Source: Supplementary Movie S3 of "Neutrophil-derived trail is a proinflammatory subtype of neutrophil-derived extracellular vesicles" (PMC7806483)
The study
Human neutrophils release membrane vesicles. Those left behind by neutrophils migrating on a coated surface are called trails (NDTRs); those released by membrane blebbing are called microvesicles (NDMVs). The authors compare how the two are made, what they contain and how they act on other immune cells.

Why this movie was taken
To watch monocyte-lineage cells in the presence of NDTRs; a companion movie uses NDMVs. The cells are THP-1, a human monocytic line, turned into M0 macrophages with PMA (48 h). The NDTRs came from fMLP-stimulated neutrophils and carry a green dye (Cell Tracker Green in the methods, calcein-AM in the movie legend). The chamber is described as a microfluidic chamber coated with vesicles, or as a confocal dish. Single panel: green fluorescence over a transmitted-light-type image, 37 °C, 5% CO2. The printed clock runs from 0:00:00 to 1:00:00, read as one hour. Scale bar 10 µm. No individual object is labelled.

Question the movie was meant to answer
Do M0 THP-1 cells interact directly with NDTRs, and if so, how?

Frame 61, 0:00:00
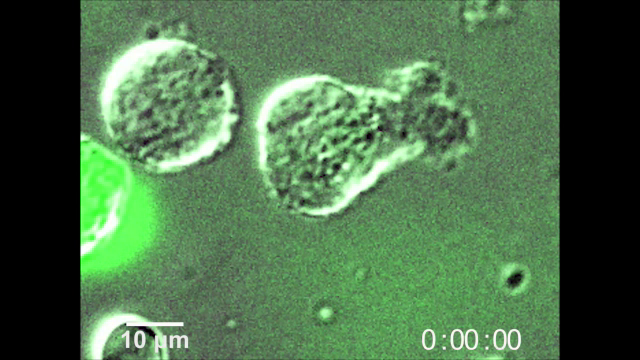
Macrophages made from THP-1 monocytes are being tested for how they handle membrane left by neutrophils. PMA pushes THP-1 cells into an adherent, phagocytic M0 state, in which actin-driven ruffles and lamellae explore the surroundings and receptors for ligands such as phosphatidylserine or opsonins can trigger uptake. In other work, NDTRs form when a migrating neutrophil's integrin-anchored rear is stretched until membrane pieces break off. Their dye marks enclosed neutrophil cytosol, so it can show whether macrophages ignore trails, bind them, engulf them as discrete packets, or take up dye diffusely.

At the start, the macrophages differ in shape. One is nearly round, about 23 µm across, with only small surface irregularities, so it is probably weakly spread. Its neighbour is polarized: a granular body narrows into a broad, lobed, ruffled extension, suggesting active protrusion, although a single frame cannot show movement. Neither contains distinct dye-filled spots above the background, so uptake is not yet evident.

The strong dye signal lies beside the round cell, in and around a partly visible cell-sized body. That is too large for one trail; it could be a labelled cell or a cell bearing many NDTRs, and saturation hides its true boundary. The small particles nearby cannot be confidently identified as NDTRs.

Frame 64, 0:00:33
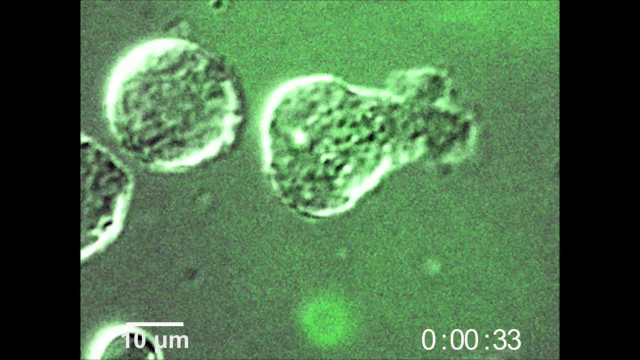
The macrophages hold their places and overall shapes while dye-bearing material moves past them, so there is still no clear capture of NDTRs. The strong dye signal beside the round macrophage has gone, yet the cell beneath it keeps its outline and granular texture. This corrects my earlier reading: that cell was neither filled with dye nor carrying a stable load of NDTRs. The signal more likely came from labelled material out of focus that drifted away; dye loss through lysis would not easily leave the cell looking so intact. A blurred dye patch about 9 µm across now lies in the open space below the polarized macrophage, probably another suspended body, since several loose particles have also shifted or disappeared.

The polarized macrophage's lobed extension has changed slightly, consistent with modest actin-driven ruffling. A compact spot of about 2.5 µm now appears over its rounded body, away from the ruffles. It is white rather than selectively dye-bright, so it could be a refractile vacuole or a particle above the cell, and does not establish uptake.

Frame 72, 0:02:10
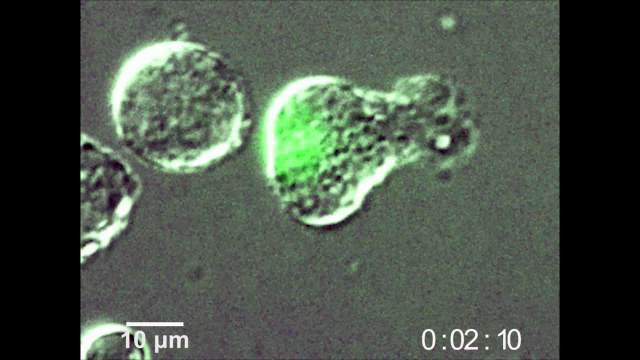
The polarized macrophage is now meeting dye-bearing neutrophil material at its surface, but it probably has not taken it up. Blurred dye first hung over the round macrophage at 1:10 and left it dark again by 1:33, so a glow over a cell need not mean binding. By 1:33 dye lay over the lower side of the polarized cell's rounded body, glowing past the margin, and by 2:10 it forms a patch roughly 10 µm across over the end opposite the lobed extension. A relocation of that size within 40 seconds is too fast for a maturing phagosome, and diffusing cytosolic dye would spread rather than leave the first site dark. Labelled material drifting or settling just above the cells fits better, perhaps one body passing from the first cell to the second; brief adhesion remains possible.

A sharp, irregular dye-bright body about 4 by 7 µm also drifted through open space, plausibly an NDTR clump. The earlier white spot has vanished from the rounded body and a similar one now sits on the extension, favouring loose particles over a vacuole. The extension itself shows only slight ruffling.

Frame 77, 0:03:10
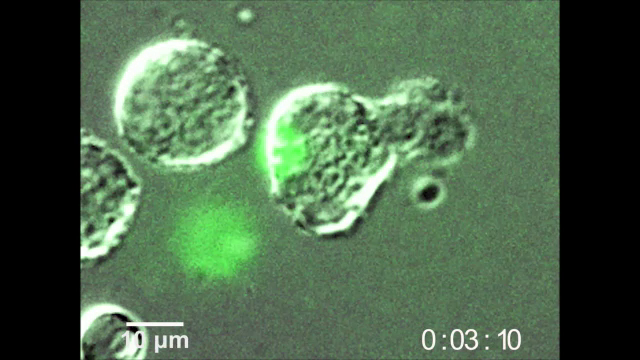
The polarized macrophage now appears to be holding labelled neutrophil material at its rounded end, opposite the lobed extension. The dye has stayed there from 2:10 through new images at 2:33 and 3:10, while loose particles moved many micrometres. This weakens my earlier reading that the material was simply passing: adhesion is now more likely, probably through surface receptors, though the movie does not identify them. The patch has narrowed from about 12 to 8 µm across, perhaps because the material settled into focus or was drawn closer to the membrane. It still glows past the cell margin, so binding is better supported than engulfment.

Other dye-bearing bodies remain unbound: a faint, blurred patch below the extension at 2:33 gives way to a brighter one in open space by 3:10, either the same body or another. The macrophage's neck has narrowed slightly, possibly through local actomyosin contraction, but no phagocytic cup is visible around the dye.

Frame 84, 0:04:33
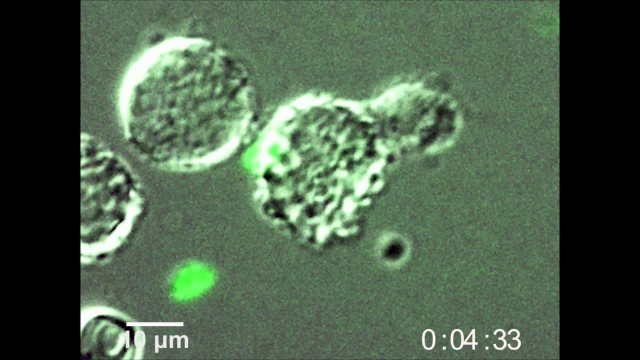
The polarized macrophage has become much more active at its surface while still holding labelled neutrophil material. Since about 3:33, the smooth edge of its rounded body has turned knobbly, first along the lower side and then around most of the margin. The round neighbour stays smooth, so a focus change alone is an unlikely cause. Rapid actin ruffling is my best guess, though small blebs are possible, and one cell cannot show that the NDTRs triggered it.

The dye remains at the same end, now about 7 µm across and broken up by bright, micrometre-sized folds or vacuoles. Part still projects beyond the margin, into the closing gap between the two macrophages. Membrane may be folding around the material, but enclosure is not shown. The extension has shortened by a few micrometres, suggesting retraction.

A free dye-bearing body sharpened from a 14 µm blur to roughly 5 by 8 µm, probably as it settled into focus, so my size estimates for blurred bodies were too large. It remains uncaptured.

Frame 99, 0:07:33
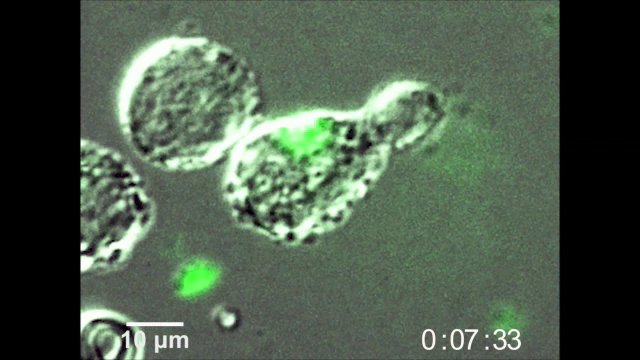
The polarized macrophage has drawn the labelled neutrophil material from its edge to a place well inside its outline, the strongest sign of uptake so far. The dye still projected past the margin at 5:10, then shifted about 8 µm toward the neck, mostly after 6:00, while the free dye-bearing body barely moved. It remains a compact patch about 10 µm wide rather than filling the cytoplasm, as expected for packaged material. Engulfment followed by inward transport is plausible, but rearward-flowing cortical actin could also carry material still bound to the upper surface; one image plane cannot separate these.

Meanwhile the rounded end advanced about 5 µm and pressed against the round neighbour, while the lobed extension narrowed and shortened. That extension now looks more like a retracting tail than the leading protrusion I first proposed. The partly visible macrophage nearby is also knobbly, and had been since about 2:33, before the polarized one. It holds no visible dye now, but labelled material lay over it at 0:00, so it does not settle whether contact with NDTRs provokes ruffling.

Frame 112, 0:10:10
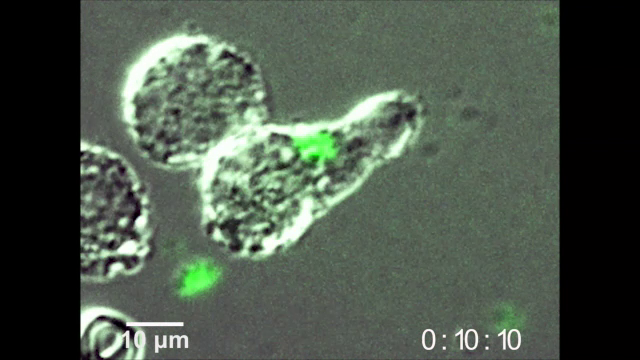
The polarized macrophage is now crawling, with its rounded end leading and its former extension trailing. Both ends shifted about 4-5 µm the same way, which supports the tail interpretation. Its neck filled into a smooth taper and its side margin lost most of its knobs, while the front stayed rough, consistent with protrusion concentrating there as myosin probably contracts the rear.

The labelled neutrophil material is kept as one compact package, about 8 µm wide rather than 10, without dye spreading into the cytoplasm. It moved back toward the neck by about 2-3 µm by 8:23, then drifted about 2 µm forward with the cell, lagging slightly. That shared motion favours material carried by the macrophage over material stuck to the dish beneath it. A ring-like texture within the dye from 8:47 to 9:47 could be a vacuole or a membrane fold, so internalization remains probable, not proven.

The uncaptured body I called free has not moved at all, so it is more likely stuck to the dish.

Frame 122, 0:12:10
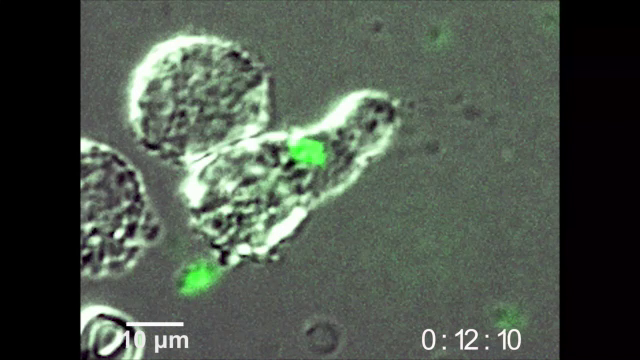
The polarized macrophage keeps crawling, and its rough leading edge has now reached, or nearly reached, the second dye-bearing body, which is still fixed in place, presumably on the dish. Front and tail each moved about 4 µm the same way, as expected when actin protrusion at the front is matched by rear contraction. Small knobs and short projections line the edge facing this body, but chance, probing or attraction could explain the approach, and nothing here shows binding. The front also slid along the round neighbour, flattening their shared border and possibly nudging that cell about 1 µm.

The first package travels with the macrophage, moving about 2 µm forward but lagging again, so it now lies closer to the tail. It has tightened from about 8 to 6.5 µm, with a smoother outline and no dye spreading through the cytoplasm. That suits membrane-enclosed cargo, though rearward drift would also fit material held on the upper surface, so internalization remains unproven.

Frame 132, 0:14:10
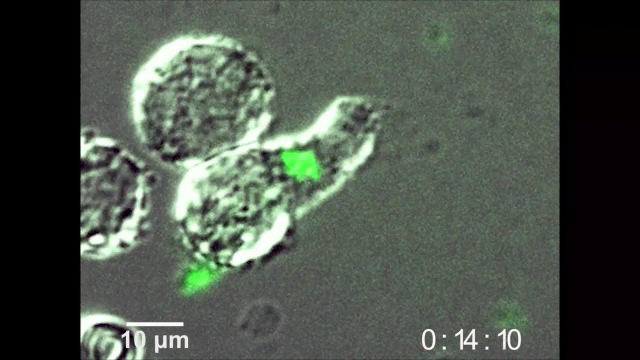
The polarized macrophage moves forward mainly by pulling in its rear. Its tail tip advances about 3.5 µm, mostly after 13:34, while the front gains only about 2 µm. This burst suggests a rear adhesion letting go under myosin tension, though neither is imaged. The front has rounded up and lost most knobs facing the second dye-bearing body, leaving a clear shoulder where it meets the tail.

The front now touches or slightly overlaps that second body, which stays put while a loose unlabelled particle drifts about 10 µm, supporting its attachment to the dish. It has not been pulled inward and no cup surrounds it, so contact is likely but capture is not shown.

The first package moves nearly 3 µm with the macrophage, no longer falling back toward the tail. From 13:10 its outline turns angular, so the smooth shape I linked to enclosure did not last. A vesicle clump squeezed at the neck could explain this; whether it is inside remains open.

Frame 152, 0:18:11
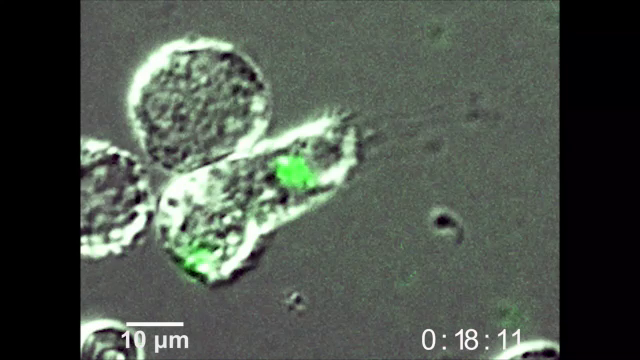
The macrophage now captures the second dye-bearing body, and this is the clearest sequence so far of it gathering neutrophil material. The body stayed fixed while the front advanced onto it. From about 16:10 bright, folded membrane overlapped its near side, and after 16:47 it moved about 3 µm inward, mostly after 17:34. It now lies inside the front margin, broken into granular patches. Movement against the cell's own advance suggests active pulling: actin-rich membrane probably wrapped it and cortical flow drew it rearward as its hold on the dish gave way. Phagocytosis fits, but one plane cannot exclude material held on the upper or lower surface.

The rear has shortened by about 5 µm, leaving thin strands stretching toward its former position. These are probably retraction fibres, tethered where the tail had adhered. The first package moves only about 1.5 µm forward and stays compact, with no sign of dye spreading, so similar inward transport may explain its earlier path.

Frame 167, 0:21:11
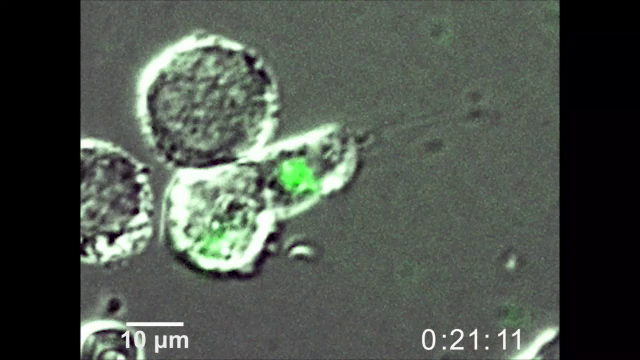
The macrophage has stopped crawling forward and is carrying the second dye-bearing body deeper within its outline. Its front rounds up and withdraws about 2 µm, while the tail tip barely moves and the waist between them sharpens, so cortical contraction probably now outweighs protrusion. Some retraction fibres persist behind it, now fainter. A thin line outside the withdrawn front may be a flat lamella left behind.

The second body moves about 4.5 µm inward, mostly after 19:34. Part of this is the front's own withdrawal, but the gap between dye and margin also widens, so rearward transport seems to continue. Its dye becomes more granular and begins to spread: the brightest part dims by about 10% while the summed signal does not fall. Bleaching or release would lower the sum, so the load is probably loosening or starting to break up. The first package stays bright and compact. The granular ring seen beside the second load at 20:47 could be a vacuole, the nucleus or folded membrane. Uptake gains support, but surface-held material is still not excluded.

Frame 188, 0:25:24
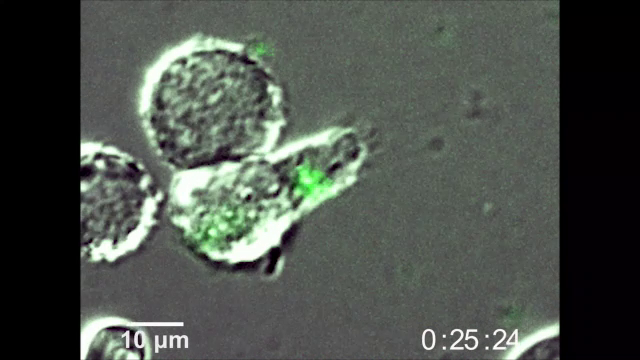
The macrophage is probably dispersing its second load of neutrophil material among smaller compartments. The dye spreads from a patch about 7 µm wide to a granular zone about 11 µm wide, mostly by 23:11. It still does not fill the cell, arguing against wholesale release into the cytosol. Phagosome fragmentation, or a vesicle clump separating, would fit, but overlapping surface folds could also make the grains.

The cell has also reversed slightly. Its tail edge pushes about 2 µm back along the old path by 22:01, briefly ragged where the retraction fibres begin, while the front loses its outer flat rim and the waist fills in. The fibres have nearly gone by 25:24. The first package shifts about 2 µm with the tail and becomes dimmer and more angular, so its earlier compactness was not lasting.

The round macrophage now meets labelled material too: a 2-3 µm dye-bearing body drifts in quickly after 23:11 and stops at its margin by 24:48. Binding is plausible, but uptake is not shown.

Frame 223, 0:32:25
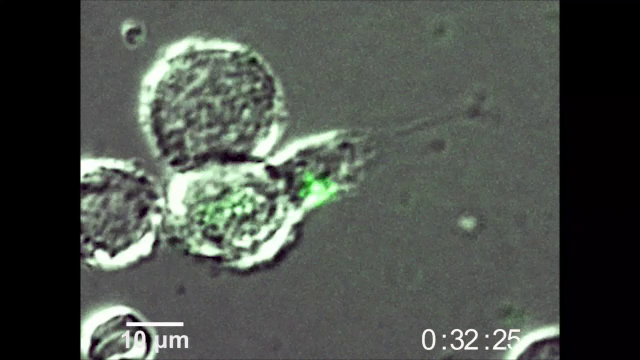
The macrophage keeps carrying its second load of neutrophil material inward while its body stays almost in place. The granular dye zone shifts about 4 µm, mostly after 28:48, from near the front margin to the middle of the rounded body. It stays a cluster of grains instead of filling the cell. In other macrophages, phagosomes travel along microtubules toward the nucleus, where lysosomes concentrate (PMC9512794), and grains gathering centrally fit that; vesicles carried on the upper surface could look similar.

The first package shifts 1-2 µm to the side of the narrowing neck and loses about a third of its dye signal, while the second loses less. The two loads remain separate.

The tail becomes ragged, and fine strands show again from 26:34, leaving one clear line by 30:01 that reaches fixed particles roughly 20 µm away. My report that the retraction fibres had nearly gone was therefore premature: at least one tether persists.

The round macrophage draws its own bound body inward. Its dye sat about 1 µm outside the cell's outline at 24:48, lies on it by about 27:00, and reaches about 1 µm inside by 31:24. It dims after 29:00 and cannot be detected at 32:25. Early uptake fits this slow crossing of the rim; flattening onto the surface, detachment and bleaching remain possible.

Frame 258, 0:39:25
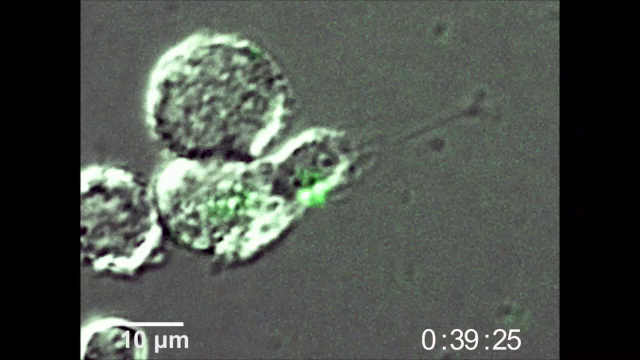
The macrophage now retains its second load of neutrophil material near the cell centre instead of moving it much further. The granular dye cluster shifts by only 1-2 µm and keeps both its width and its signal, while the body around it changes shape repeatedly. The knobby lower margin gives way to a smooth rim by 33:24, broad and steep at 34:24, turns knobby again by 35:24 and is heavily folded by 39:25, as if spreading or blebbing alternates with contraction. The cluster's persistence through that remodelling weakens my idea that surface folds create the grains and favours small internal compartments, although the optical plane still cannot prove enclosure. Nothing here shows digestion of the load.

The first package stays about 7 µm long, but its brightest part now sits at the neck's edge and reaches past it, so surface attachment remains possible.

The cell creeps forward slowly, its front gaining 1-2 µm as its tail shortens by about 2 µm. The tether still reaches the fixed particles, so the rear probably contracts against a lasting adhesion.

Faint dye shows again on the round macrophage from about 34:24, roughly 1 µm inside its outline where its small body had been drawn in. It only slightly exceeds the rest of the rim, so a remnant taken into that cell is possible rather than shown.

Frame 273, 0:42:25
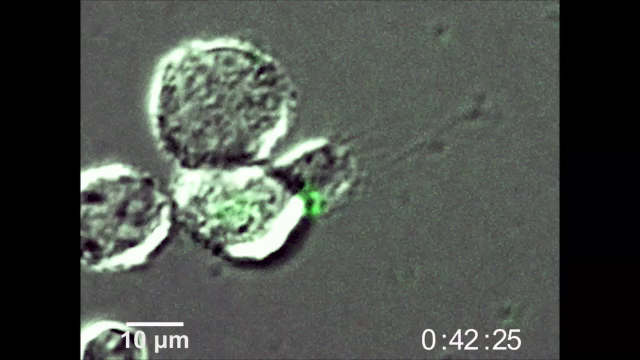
The macrophage stops its brief forward creep and rounds up after a short burst of protrusion. A lobe bulges from its lower side near the neck by 0:40:02, broad spreading along the lower margin follows by 0:40:25, and after 0:40:49 the body draws in. The front ends about 3 µm back while the tail hardly advances, so cortical contraction probably outweighs actin-driven spreading. A smooth, thick rim replaces the folded margin by 0:42:25; a broad bleb or a steep rounded edge would fit. The neighbouring macrophages shift into some of the vacated space.

The second load's granular dye stays near the body centre throughout this reshaping, further favouring internal compartments. The first package instead shrinks to about 4-5 µm and lies at the outer edge of the deepening cleft between body and tail. Surface attachment now seems at least as likely as engulfment, weakening my earlier view of probable internalization. Several fine strands still anchor the tail.

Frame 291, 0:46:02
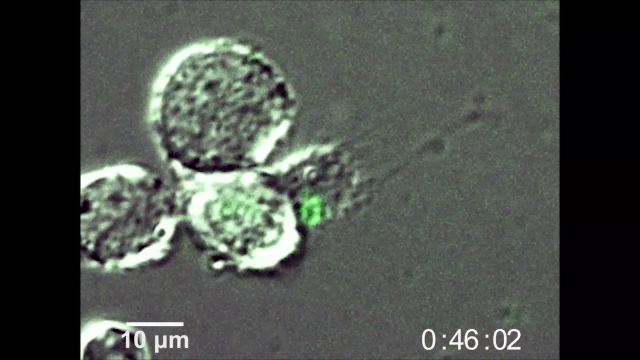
The macrophage continues to round up its main body without moving off, probably because cortical tension keeps cancelling its protrusions. The smooth lower rim narrows by 0:43:39, is broad again by 0:44:12, then thins and wraps round a smaller, steeper body. This cycling over a minute or two suits repeated blebbing or brief lamellar spreading. Small knobs return below, and a flatter granular zone remains between the body and the partly visible neighbour, perhaps thin cytoplasm still adhering there.

The tail does not follow: it flattens, its edge becomes ragged, and it spreads slightly toward the fixed particles, where a strand still holds. Body and tail may therefore be pulling against each other.

The second load's granular dye stays central as the body contracts, still favouring internal compartments. The first package, 4-6 µm across, now sits beyond the cleft on the tail side, separated from the body by a dark edge. It therefore belongs with the tail, but whether inside or on its surface is unresolved.

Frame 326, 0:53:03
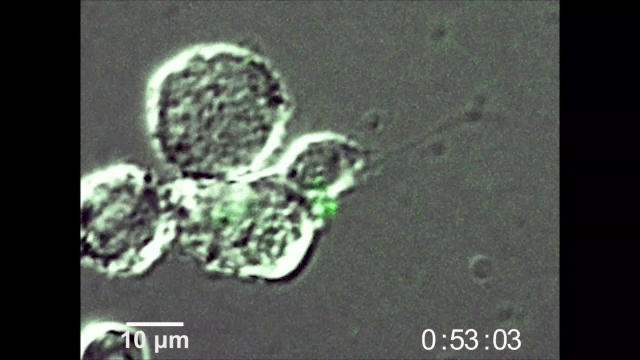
The macrophage spreads its main body again in more than one bout, then pulls its flattened tail into a compact, steep-edged knob. The body swells into a smooth-edged drum by 47:00, its margin is knobby by 48:02, draws in again about 51:00, and by 53:03 it has widened to about 25 µm, from about 19 µm at 46:02, with a smooth rim advancing toward the tail. Actin-driven spreading, perhaps with blebbing, probably alternates with cortical contraction here. The tail rounds up mostly after 51:49, suggesting that its remaining adhesions partly let go under cortical tension. A long strand still reaches toward the fixed particles.

Until about 52:30 the first package is a compact patch that often shows a dark core, as a hollow vesicle cluster or dye around a vacuole would. As the tail rounds, it breaks into several dye-bearing pieces strung along the cleft. Mechanical pulling on a vesicle clump fits this rapid change, although fragmentation of an internal compartment is possible; its side of the membrane remains unresolved.

The second load stays within the body, somewhat fainter at the end but no more widely spread. A focus shift, bleaching or degradation could explain that; release into the cytosol is not supported.

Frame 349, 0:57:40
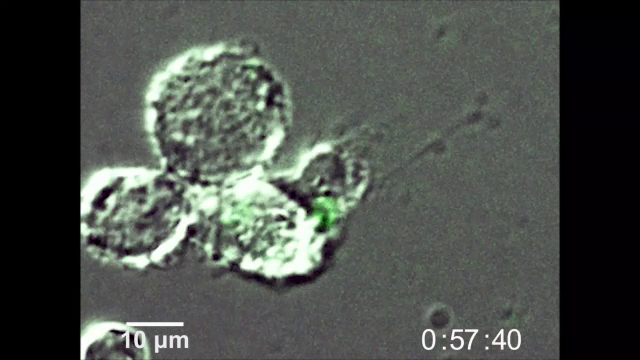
The macrophage draws its broadly spread body back into a steeper, thicker shape. Its lower rim turns knobby by 0:54:39, then smooth and rounded by 0:56:50, and a tall ridge stands beside the deepened cleft by 0:57:40, so cortical tension again seems to follow a phase of spreading.

As the body pulls in, the first package regathers from a string of pieces into one wedge about 5 µm across, mostly after 0:56:03. This corrects my suggestion of fragmentation: a deformable vesicle clump stretched and released at the cleft fits better, on either side of the membrane. The second load stays granular near the body centre, weakening cytosolic release as the cause of its earlier dimming.

The tail flattens at its tip and shifts about 2 µm, swinging the long strand while its far end stays fixed, as expected of a tether under tension. Finer strands fan out beside it. The round macrophage's smooth rim also becomes knobby with no fresh dye arriving, but it had bound a small labelled body earlier, so this does not show whether cargo affects surface activity.

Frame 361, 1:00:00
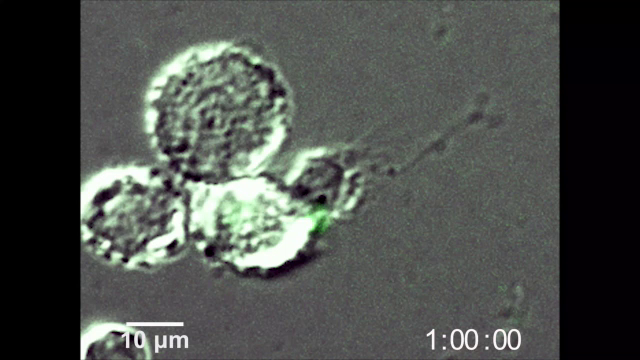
The macrophage ends the hour still switching between contraction and spreading while holding both loads of neutrophil material. Its main body rounds up abruptly between 0:58:26 and 0:58:50 inside a thick, smooth rim, probably as cortical tension peaks. In the final image, within half a minute of the one before, it has spread again toward the partly visible neighbour, filling the flat zone between them up to a sharp shared border.

The second load stays granular inside that rim through both phases, best explained by small internal compartments, without proof of enclosure. The first package, now about 4 µm across, remains at the outer edge of the cleft, its side of the membrane unresolved. The tail shifts about 1.5 µm toward the body, mostly at the end, while the long strand stays fixed at its far end.

Overall, the movie supports direct binding and active gathering of dye-bearing material, presumably NDTRs. Uptake is likely for the second load and uncertain for the first. It is possible for the one small body bound by the round neighbour, which leaves at most faint dye just inside that cell's rim, and is not shown in the partly visible neighbour.

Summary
PMA-differentiated THP-1 macrophages can gather neutrophil material by adhesion, crawling and rearward surface transport. Here, one polarized macrophage did most of this. Dye-bearing material, presumably NDTRs, settled at its rounded end from about 2:10 and lay well inside its outline by 7:33. The cell then crawled with that end leading, probably by actin protrusion in front and myosin contraction behind. It met a second, dish-attached body at about 12-14 min and drew it inward from 16:47. Retraction fibres tethered the tail from about 15 min, and forward crawling stopped by 21:11. The second load spread into grains by about 23 min, with no loss of summed dye, and reached the cell centre by about 32 min. The first stayed with the tail and ended at the cleft between body and tail. From about 33 min the cell repeatedly spread and rounded up, pressed against its neighbours. The round neighbour bound one 2-3 µm body at 24:48 and drew it about 2 µm inward across its rim by 31:24, leaving only faint dye. Neither large load visibly filled the cytoplasm.

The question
Partly answered. If the dye-bearing bodies are NDTRs, the movie clearly shows direct interaction: one macrophage binds them, carries them and pulls one inward. The best evidence is the second body: fixed and separate at 7:33, inside the front margin at 18:11, and granular near the cell centre at 42:25 and 1:00:00. This makes phagocytosis or another form of engulfment likely. It is not proven, because one plane cannot separate internal from surface-held material and no complete cup is seen. The first load is more ambiguous, lying at the cleft from 42:25. The second body, about 5 by 8 µm, is large for one trail: in the companion movie of fMLP-treated neutrophils, a trail is a thin strand with a bead far smaller than the cell. It may be a clump or a cell fragment. Dimming alone cannot be read as digestion, since this body lost about a third of its signal between 4:36 and 12:10, before any visible contact. In the NDMV companion movie, a macrophage likewise meets a fixed body at about 14 min and holds grains by 23 min, so the behaviour is not special to NDTRs. With so few cells and no vesicle-free control, frequency and specificity remain unknown.

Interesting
1. The two loads diverge: the second becomes granular and central, while the first stays a deformable clump at the tail (18:11-1:00:00). One may be engulfed and the other surface-held. Elsewhere, giant neuronal vesicles are broken into many smaller ones after engulfment (PMC10023159), which the second load resembles. The divergence is clear; the cause is uncertain. Confocal z-stacks with a membrane marker, external dye quenching, and LAMP1 or a pH-sensitive label would test this.

2. Forward crawling stops as the second body is drawn in (18:11-21:11). The macrophage in the NDMV movie also shortens and rounds up after its capture, but only later. Cargo could halt migration, but crowding by neighbours or tail tethers could too. Confidence in a causal link is low. Tracking many isolated cells given NDTRs, inert beads or nothing, with and without cytochalasin D, would help.

3. The macrophage leaves strands up to about 20 µm long, anchored at fixed particles (15:12-1:00:00) that had lain at the edge of its extension at about 6:40 and were exposed as it withdrew. They are probably retraction fibres ending at old adhesion sites. Other migrating cells grow migrasomes on such fibres (PMC9786993), so macrophages might shed trails of their own; shedding is not shown. Membrane and integrin labelling, with integrin blockade, would test this.

